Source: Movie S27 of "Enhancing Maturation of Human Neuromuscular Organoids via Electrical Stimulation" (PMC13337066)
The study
The authors grow neuromuscular organoids (NMOs), containing spinal cord neurons and skeletal muscle, from human induced pluripotent stem cells. They expose them to electrical pulse stimulation (EPS) during development and compare them with non-paced controls.

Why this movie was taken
It is one of three recordings (control, stable EPS, increasing EPS) made for mechanobiological characterisation. It shows one day 60 organoid of the WTC line (titin tagged with GFP, not imaged here) after chronic stable EPS: 0.5 Hz, 10 V, 10 ms pulses for 30 min every other day from day 30. Single brightfield time-lapse view, no fluorescent marker. The methods call the dark region the muscular region; its outline and area were measured. The organoid sits in a stimulation chamber; the test pulses are 1 Hz, 10 V, 10 ms, and a label at upper left names them. Recordings are stated to last 60 s, with pulses delivered after the first 10 s. No clock is printed. Scale bar 1 mm.

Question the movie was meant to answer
Does the organoid's shape, area or position change during the recording, where, and with what timing relative to the pulses?

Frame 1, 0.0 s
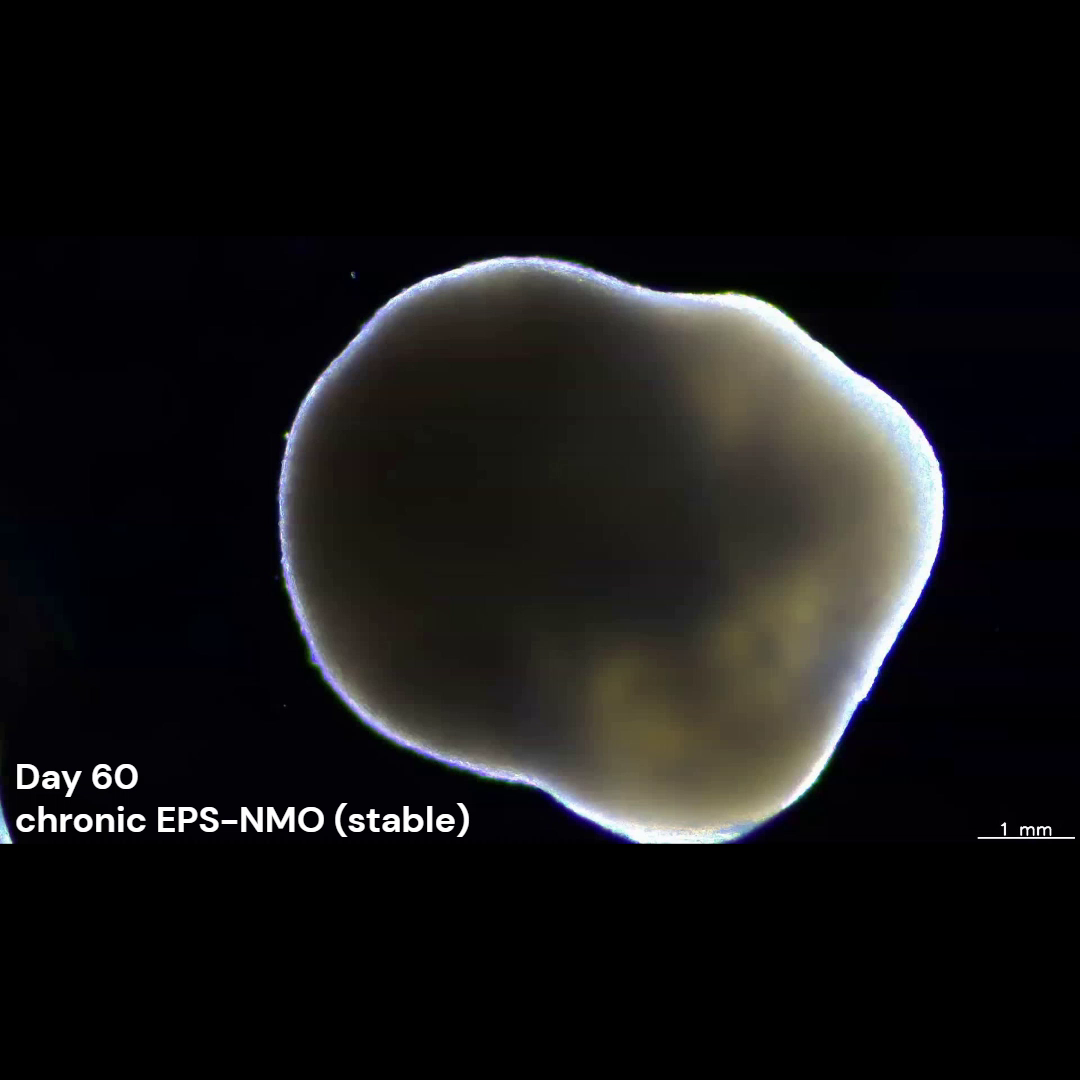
The neuromuscular organoid at rest is a self-organised tissue of human spinal cord neurons and skeletal muscle, roughly 6 to 7 mm across by the scale bar. Its dense, light-blocking mass, which fills most of the body, is what the authors call the muscular region. The paler lobes along the other side transmit more light and are probably neural-rich or simply thinner, which brightfield cannot settle.

In skeletal muscle generally, motor neurons release acetylcholine, the fibre membrane depolarises, the sarcoplasmic reticulum releases calcium, and actin and myosin shorten the sarcomeres. A 10 ms field pulse can start this chain by depolarising fibres directly or by firing motor axons, so a twitch alone would not prove synaptic transmission. The test asks whether muscle trained by stable pacing since day 30 now shortens enough, and synchronously enough, to deform or drag the whole organoid with each 1 Hz pulse.

No pulse label is showing, so this is the unstimulated baseline. The outline is smooth and continuous, with shallow indentations between lobes and no obvious local pinching. One still cannot exclude spontaneous contraction or tell resting tone from passive shape. The lower lobe just meets the edge of the view, so movement is best judged on the free muscular margin.

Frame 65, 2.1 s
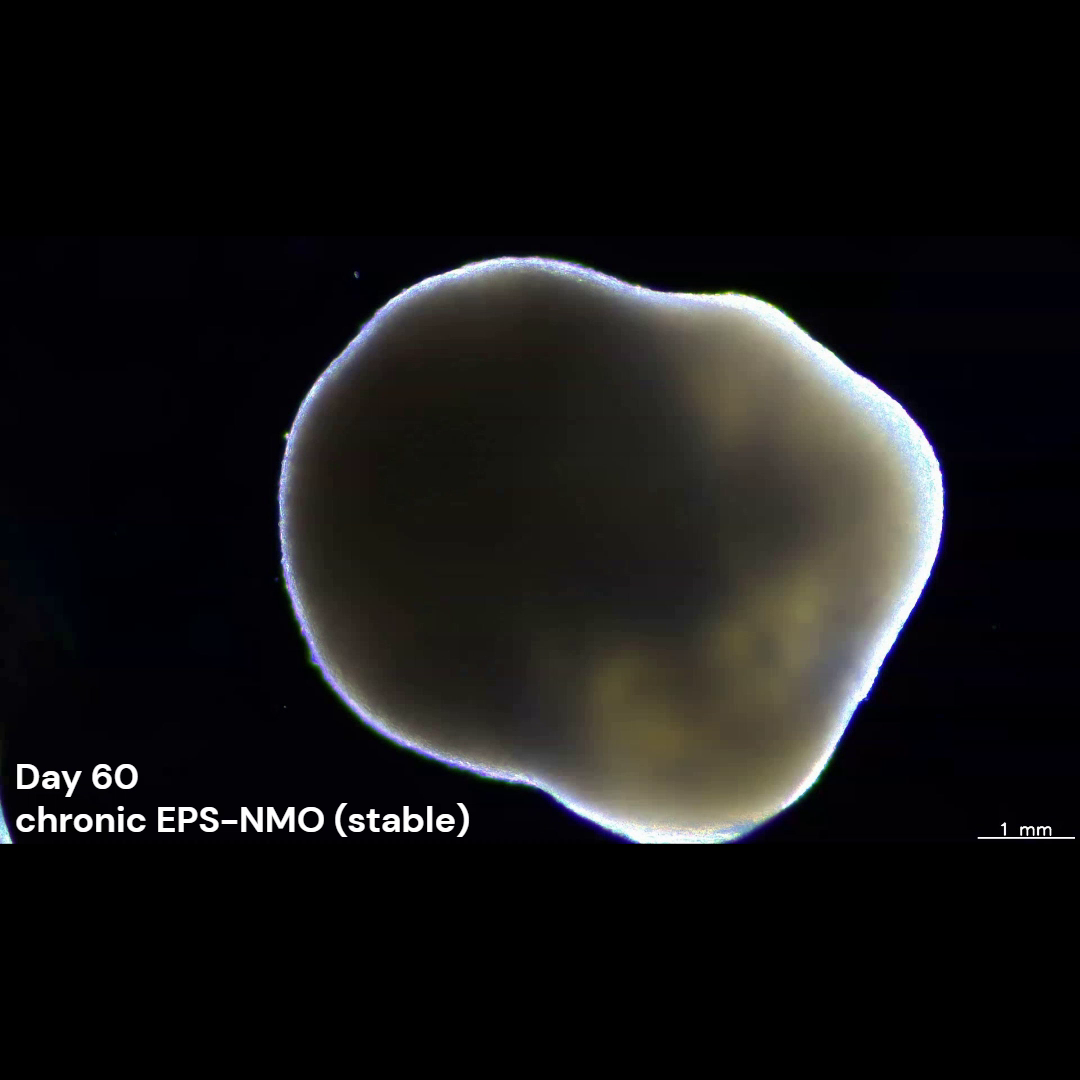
The organoid stays mechanically quiet through its first two seconds without pulses. The muscular margin, the indentations between lobes and the paler side all keep their shape and position, so the tissue shows no spontaneous twitch large enough to move its outline. Its muscle fibres are therefore probably either inactive or firing too sparsely and out of step to deform a body this size. In other neuromuscular organoids, motor neuron activity can drive spontaneous contractions, but two seconds is too short to rule out infrequent ones here, and brightfield would miss calcium transients or shortening deep in the opaque mass.

Faint tonal differences inside the paler lobes do not come with any displacement of the edge, so they are not evidence of contraction. This still outline gives a steady reference: a later shift in step with the pulses would stand out from resting behaviour.

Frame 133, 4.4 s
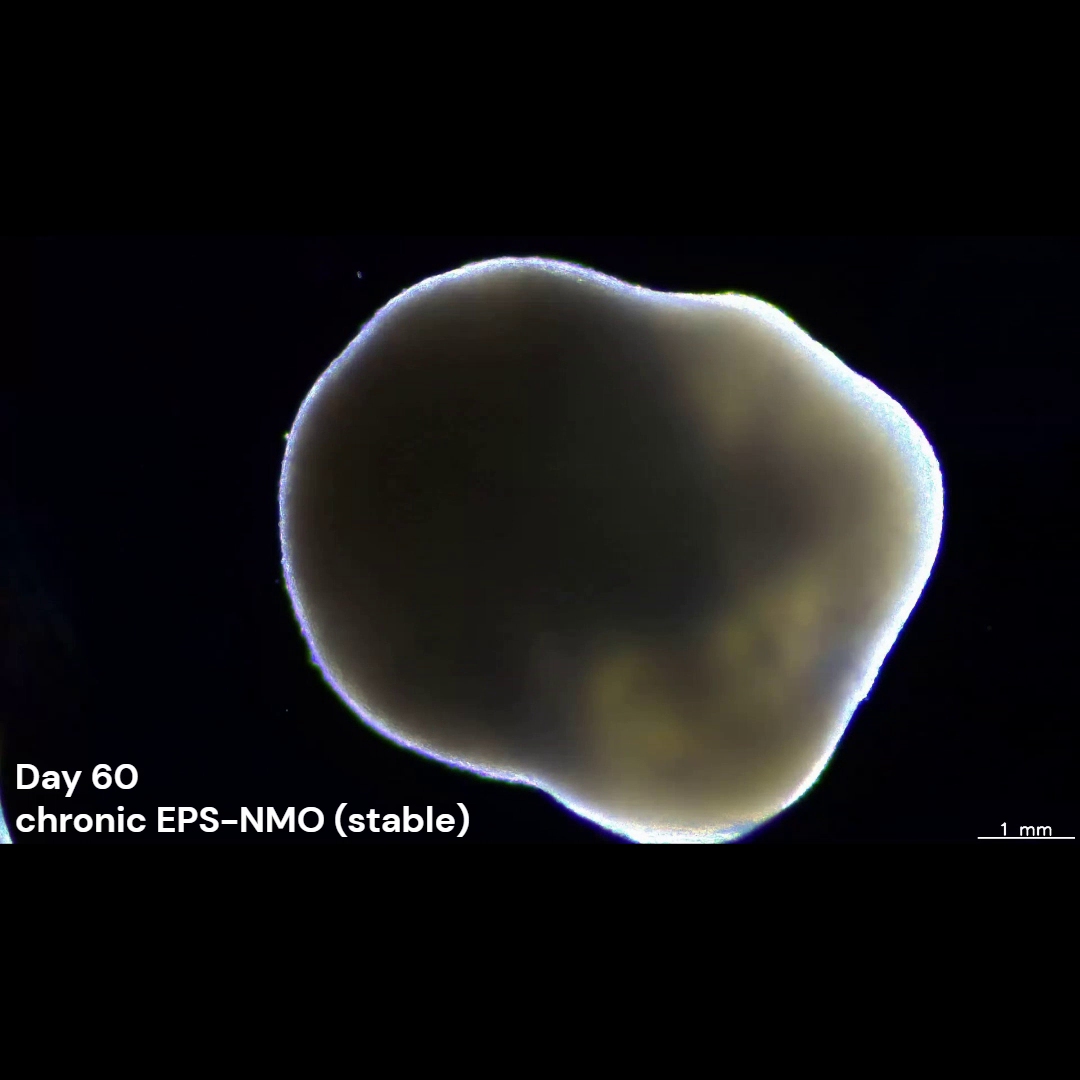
The organoid remains almost mechanically quiet without pulses. Both the free muscular margin and the paler lobes keep their outline and position through 4.4 s, and the indentations between lobes neither deepen nor relax. The sharper mottling within the paler tissue comes without any matching movement of its edge, so it is more likely an effect of video compression than muscle shortening.

The margin does carry a ripple of only about 3 µm with peaks roughly one second apart, near 2.1, 3.1 and 4.1 s, and the paler side ripples in the same direction but less. This is far below anything visible by eye. It could be a very weak spontaneous rhythm, vibration or stray current, and nothing here separates these. No movement appears at the paced 0.5 Hz, although about two such cycles would have fitted here, so a month of stable pacing has not left this organoid with a visible self-sustained beat. Rare bursts, weak local twitches and constant resting tension all remain possible.

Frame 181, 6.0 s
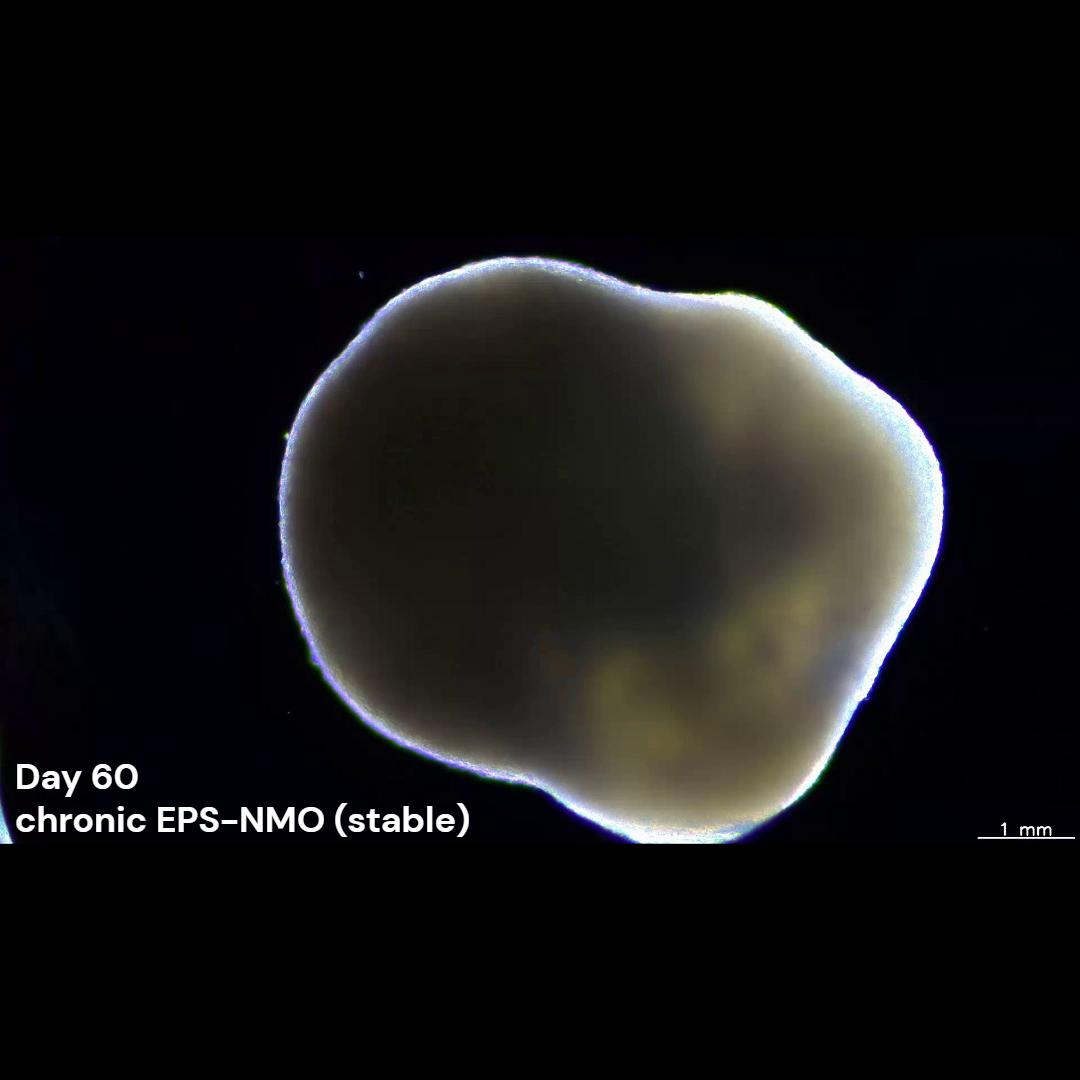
The organoid is still at rest without pulses, and neither the muscular margin nor the paler lobes visibly shift or change shape by 6.0 s. Twitches in immature, cultured human muscle usually take a few hundred milliseconds to rise and relax, so a coordinated twitch in the last second should have displaced the free muscular edge. Only the ripple of about 3 µm, at roughly one cycle per second, continues there.

The fibres therefore probably lack a strong synchronous trigger at this point, whether because the motor neurons are silent or because scattered firing recruits too few fibres to load the surface. The stillness does not show that the muscle is unable to contract; excitability and force will only be tested when the pulses arrive. A slight brownish tint where dark and pale tissue meet comes with no edge movement, so it gives no evidence of contraction.

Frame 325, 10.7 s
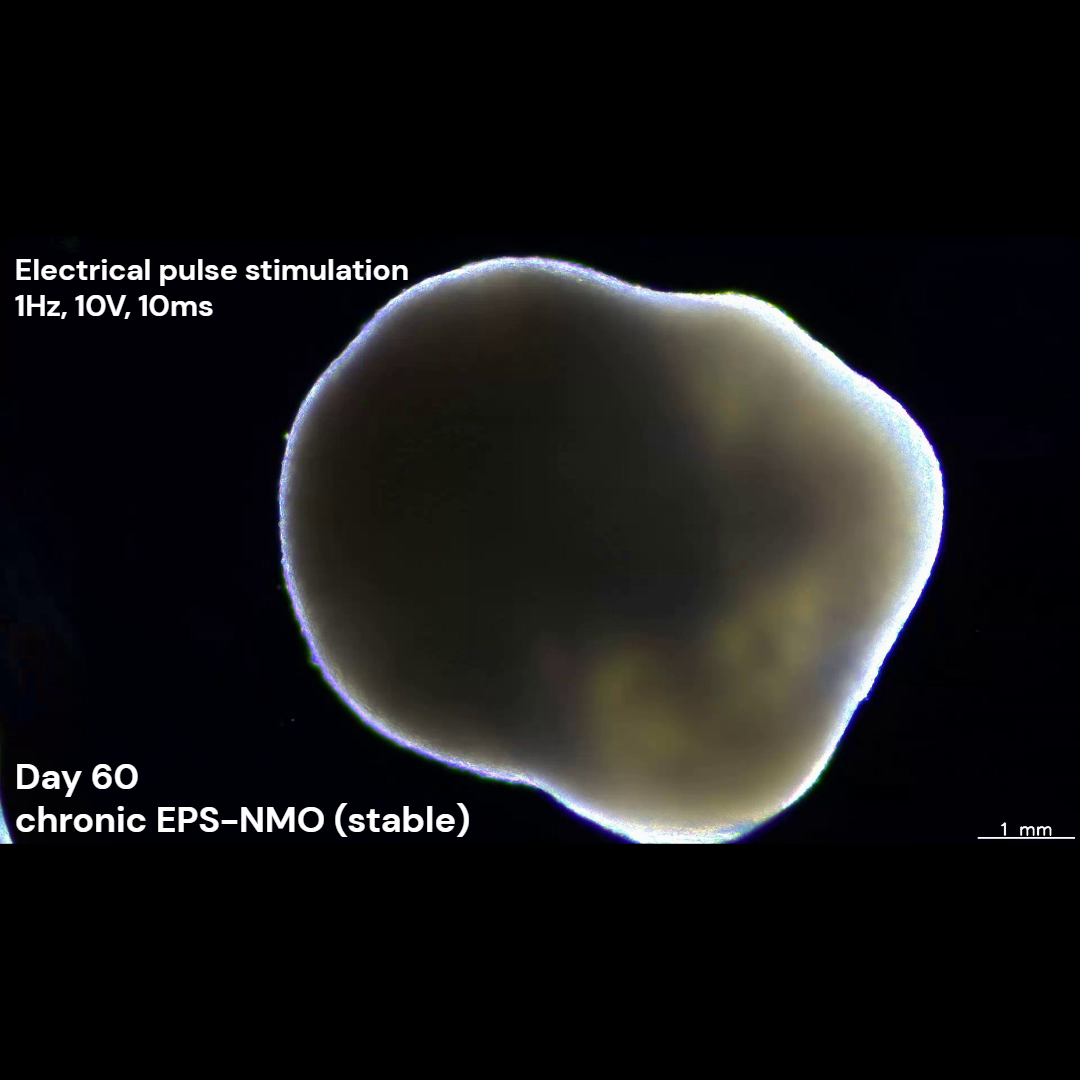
The organoid has just entered the labelled stimulation period but has not visibly responded. The pulse label appears between 10.5 and 10.7 s, while the muscular margin, the paler lobes and the indentations between them hold the outline they had at 6.0 s. The edge is also steady from 9.8 to 10.5 s, so the muscle enters the test with no visible twitching.

This is too early to call a failed response. Skeletal muscle generally begins to shorten within tens of milliseconds of an action potential, but the label need not mark the exact first pulse, and at 1 Hz that pulse could still be up to a second away. If one has already fired, it either recruited too few fibres or produced too little force to move the surface, or the twitch fell outside the sampled moments. The next few seconds, covering several pulses, will separate these possibilities.

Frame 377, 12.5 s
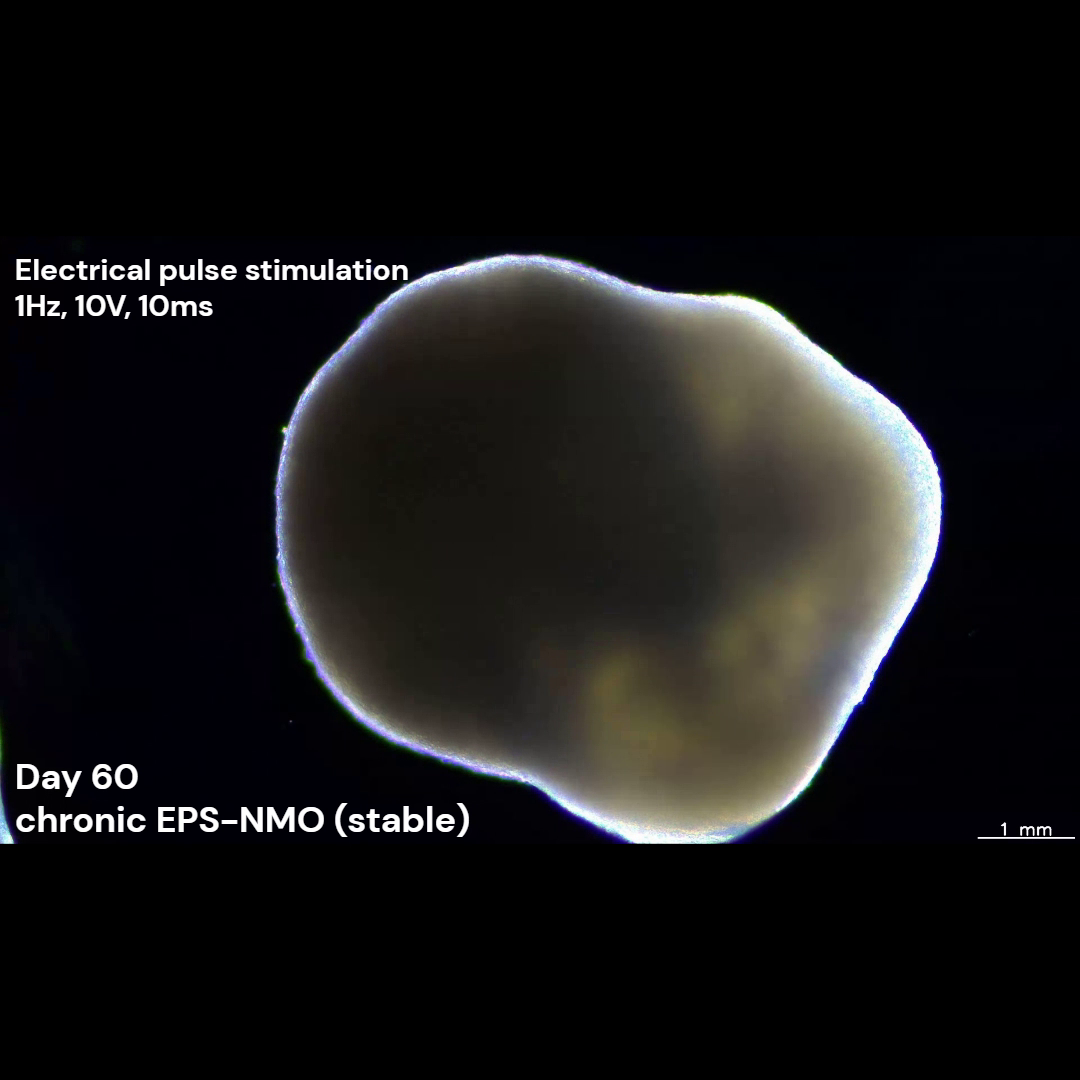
The organoid now answers the first two pulses, and it both moves and changes shape. Within about 0.3 s of the label its free muscular margin jumps outward by about 65 µm, while the paler side follows in the same direction by only about 20 µm. The body becomes about 45 µm wider, and the flank beside the lower indentation is drawn inward by about 40 µm, so this is not a rigid slide. The margin then recoils by about 30 µm before a second, smaller jump at 11.8 s.

A fast rise, lasting far longer than the 10 ms pulse, and a slow recoil fit a synchronous twitch. Shortening muscle keeps its volume, so fibres pulling across or through the body could probably squeeze this margin outward while drawing another flank in. A second body at the edge of the view, probably another organoid, shifts the opposite way at the same moment, which rules out a simple stage or camera movement.

At 12.5 s the margin is still about 40 µm outside its resting place, so relaxation is incomplete or the body has been reseated. A passive push by field or fluid is less likely but not excluded.

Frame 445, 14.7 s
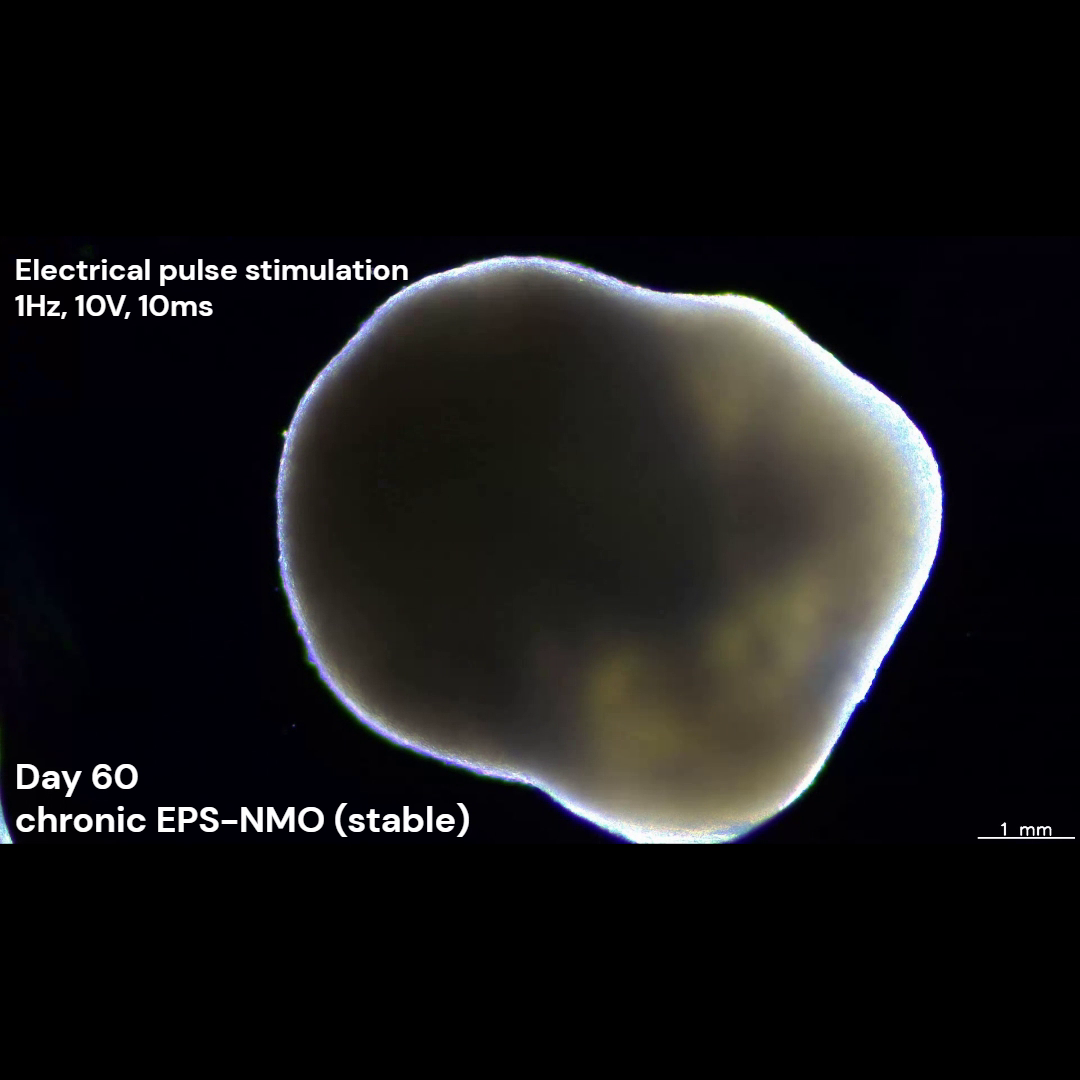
The organoid makes two more twitch-like sways, one for each pulse expected here. The free muscular margin slips outward by about 25 to 30 µm at 12.7 and 13.6 s, reaching its peak after about 0.3 to 0.4 s, then creeps back before the next. The paler side follows the same way by about 10 µm, so each sway widens the body by roughly 20 µm.

The spacing of the four movements so far, 0.9 to 1.1 s, ties them to the 1 Hz pulses. If fibres are firing together, each pulse probably releases calcium briefly, and its reuptake with elastic recoil gives the slow return.

The resting position is also easing: by 14.7 s, at the end of a recoil, the margin lies about 30 µm outside its unstimulated place, against about 40 µm at 12.5 s, and the drawn-in lower flank has partly relaxed. The first pulses therefore left an offset that is only partly recovered.

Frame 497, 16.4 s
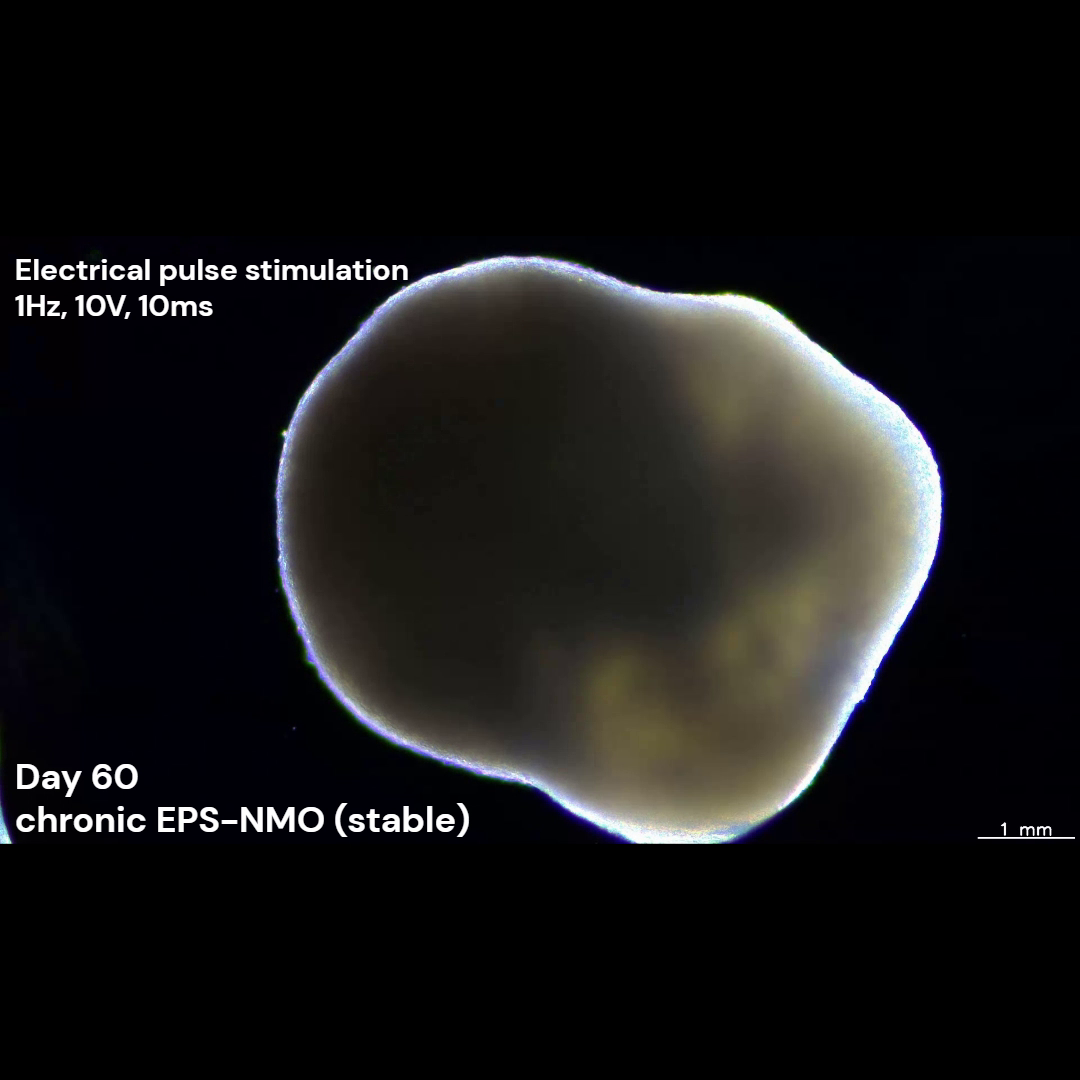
The organoid keeps answering each pulse with a fast outward slip and a slower return. Its free muscular margin moves out by about 35 µm just after 14.7 s and by about 25 µm at 15.6 s, and by 16.4 s it has crept back to within 5 to 10 µm of its 14.7 s position.

A rise over 0.1 to 0.4 s and a return lasting most of the remaining second fit a muscle twitch followed by calcium reuptake and elastic recoil. The paler side shifts in the same direction by only about 10 to 15 µm, so the body translates and widens slightly rather than narrowing. Outward motion does not argue against shortening, because a contracting mass must bulge somewhere. Where the fibres run inside this opaque tissue cannot be seen.

